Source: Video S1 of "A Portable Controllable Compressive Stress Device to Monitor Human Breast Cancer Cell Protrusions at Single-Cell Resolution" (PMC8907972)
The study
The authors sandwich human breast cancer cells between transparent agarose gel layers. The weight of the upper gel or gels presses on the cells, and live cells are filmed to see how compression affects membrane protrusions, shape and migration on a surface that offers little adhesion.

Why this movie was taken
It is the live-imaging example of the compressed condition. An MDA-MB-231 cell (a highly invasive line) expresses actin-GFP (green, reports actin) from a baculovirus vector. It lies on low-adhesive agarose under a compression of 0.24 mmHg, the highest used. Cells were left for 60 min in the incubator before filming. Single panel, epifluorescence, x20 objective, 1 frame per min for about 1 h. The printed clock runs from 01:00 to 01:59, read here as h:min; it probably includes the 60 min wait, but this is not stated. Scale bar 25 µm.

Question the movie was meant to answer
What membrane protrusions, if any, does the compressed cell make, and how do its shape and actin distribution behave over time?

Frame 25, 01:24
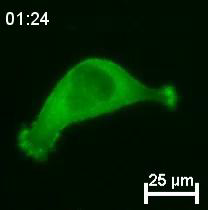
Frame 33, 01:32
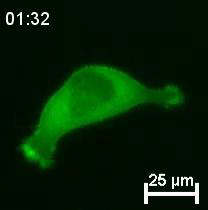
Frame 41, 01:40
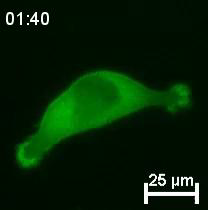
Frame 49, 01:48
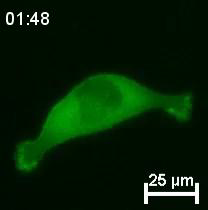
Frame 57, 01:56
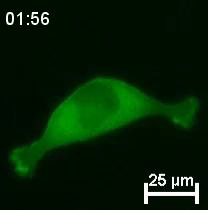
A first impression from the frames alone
A bright cytoplasmic pool forms beside the nucleus with a sharp, almost straight boundary. At first the dim nucleus is oval and its border toward the broad protrusion is soft. From about 01:20-01:30 that border becomes crisp and straight, and a bright pool fills the body beside it until the end. The convex outline bulges over the pool and dips where the pool meets the nucleus. The nucleus may be flattening into a plug across the body, with cytoplasm collecting behind it as the broad neck thins. Because actin-GFP brightness also follows thickness, this could be a volume or pressure compartment rather than more actin filaments. The notes mention only the dip.

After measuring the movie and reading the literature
Nucleus to one side leaves two cytoplasmic pools
In the one squeezed cancer cell filmed, the nucleus-like dim region comes to lie against one side as the cell stretches, leaving a rounded bright pool of cytoplasm on each side with a straight border on one of them, while a passage below stays visibly bright.

What cannot be tested comes first. This is one cell with one label. There is no nuclear dye, volume marker, height map or bleaching test, so nuclear identity, thickness, pressure and exchange are untested. No independent cell in the three other movies could be scored.

The cell is a compressed breast cancer cell stretched between two actin-rich protrusions. The first reader saw a bright pool form beside the nucleus with a sharp, straight border and suggested that the nucleus had become a plug.

The straight border is real in 1 of 1 cell. Its scatter about a line falls from 0.76 to 0.31 um, with 0 of 27 fitted late frames above the early median. The outer edges do not sharpen with it. The gain in crispness is small and noisy.

The pool's formation is only half right. A bright arc is there from frame 2. At two of three brightness thresholds its area and share of signal do not clearly rise. At the highest threshold the bright core grows from 63 to 117 square micrometres and then falls to 97. Existing cytoplasm therefore seems to round up and thicken or concentrate. A smaller core appears on the other side too, and signal to the left of the nucleus does not increase.

What else changes is the ring of cytoplasm. Over the top of the nucleus it fades from 1.08 to 0.75 of the body median, close to the nuclear level, while the route underneath goes only from 1.09 to 1.03. The lower route is brighter in 40 of 40 frames from frame 20, under five of five analysis settings. This argues against a complete plug, though a widefield image cannot exclude a thin seal in depth.

Some results go against my reading. Video 4, a screen recording of the same cell with an overlay, does not cleanly show the one-sided loss before 60 minutes, and the upper rim does not reopen when the cell later shortens. Only the rejoining of the pools below is seen. The body hardly narrows and the dim region does not flatten across the cell, so squeezing by elongation is not shown. The dim region has two levels, and only the paler one meets the straight border.

The paper pictures this without describing it in the text read. Figure S3 shows this cell with the pool at t30 and t60. Figure S5 shows a second compressed cell whose Hoechst nucleus and stained cytoplasm meet along a near-straight line. The nearest opened paper, PMC8730821, already establishes that nuclei passively follow moving cell boundaries.

I put geometry around an off-centre nucleus at about 70%. Interest is low.

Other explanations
1. Nuclear plug or pressure compartment: about 10%. For: upper route lost, bright core grows at the highest threshold, pool lies between dim region and neck. Against: lower route at 1.03-1.09 of body median in every 10-frame window; dim region spans at most 0.71 of body width; signal left of it falls 0.43 to 0.36 while the right rises 0.17 to 0.27. Widefield cannot exclude a tight seal in z; needs photobleaching.
2. Tilt, rolling or refocusing of the nucleus: about 12%. For: only one border becomes prominent, the dim area changes, and two brightness levels exist. Against: outer edges do not sharpen. Needs a z-stack.
3. Local actin filament assembly in the pool: about 5%. For: actin reporter and growing bright core. Against: smooth texture, a right-hand core growing too. Needs a volume marker.
4. Dim region is not all nucleus (overlaps with the above; about 20%). It has a darker lobe of about 130-170 um2 inside a wider 280-400 um2 region, while Hoechst areas at 0.24 mmHg average about 168 um2, n = 6. Only the intermediate level meets the straight border.
CONTRARY CONTROL: in Video 4's screen recording of the same cell, upper and lower routes are nearly equal at many times before 60 min (for example 0.99 and 0.99 at 56 min). A magenta overlay and a cross lie on the cell there, so I trust Video 1 more, but it did not independently confirm the asymmetry.

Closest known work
PMC8730821, Viscous shaping of the compliant cell nucleus: opened (passages). Same: the nucleus passively follows moving cell boundaries through intervening cytoplasm. Differs: mainly spreading adherent fibroblasts; no pool or one-sided rim loss in the passages read. Left as new: only the description, in 1 compressed cell on a low-adhesion gel, of a ring of cytoplasm turning into two pools with an open lower route.
PMC8907972 (source): opened; pictures the same cell and arrangement, undescribed.
PMC11338266 (nuclear deformation in hydrogel channels) and PMC4522647 (leader blebs under non-adhesive confinement): search openings only, not opened; related confinement, different geometry or protrusion.
The 'nuclear piston' idea is recalled; three searches did not return the original papers, so it is an unopened lead.

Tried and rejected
Complete plug: lower route remains bright. General refocus: outer edges do not sharpen. My first statement that the pool does not grow at all: withdrawn, because the 1.25x core grows. My first statement that the state is fully reversible: narrowed, because the upper rim does not reopen in Video 4. Outline dip: at most 1 px. Frame 9 outlier in a check (0.80 both routes) came from peak picking or masking; with pools restricted to the body, a check window medians are stable. A check failed on segmentation. Video 4 times are estimated from the plot cursor; its last row (frame 110) is mis-timed.

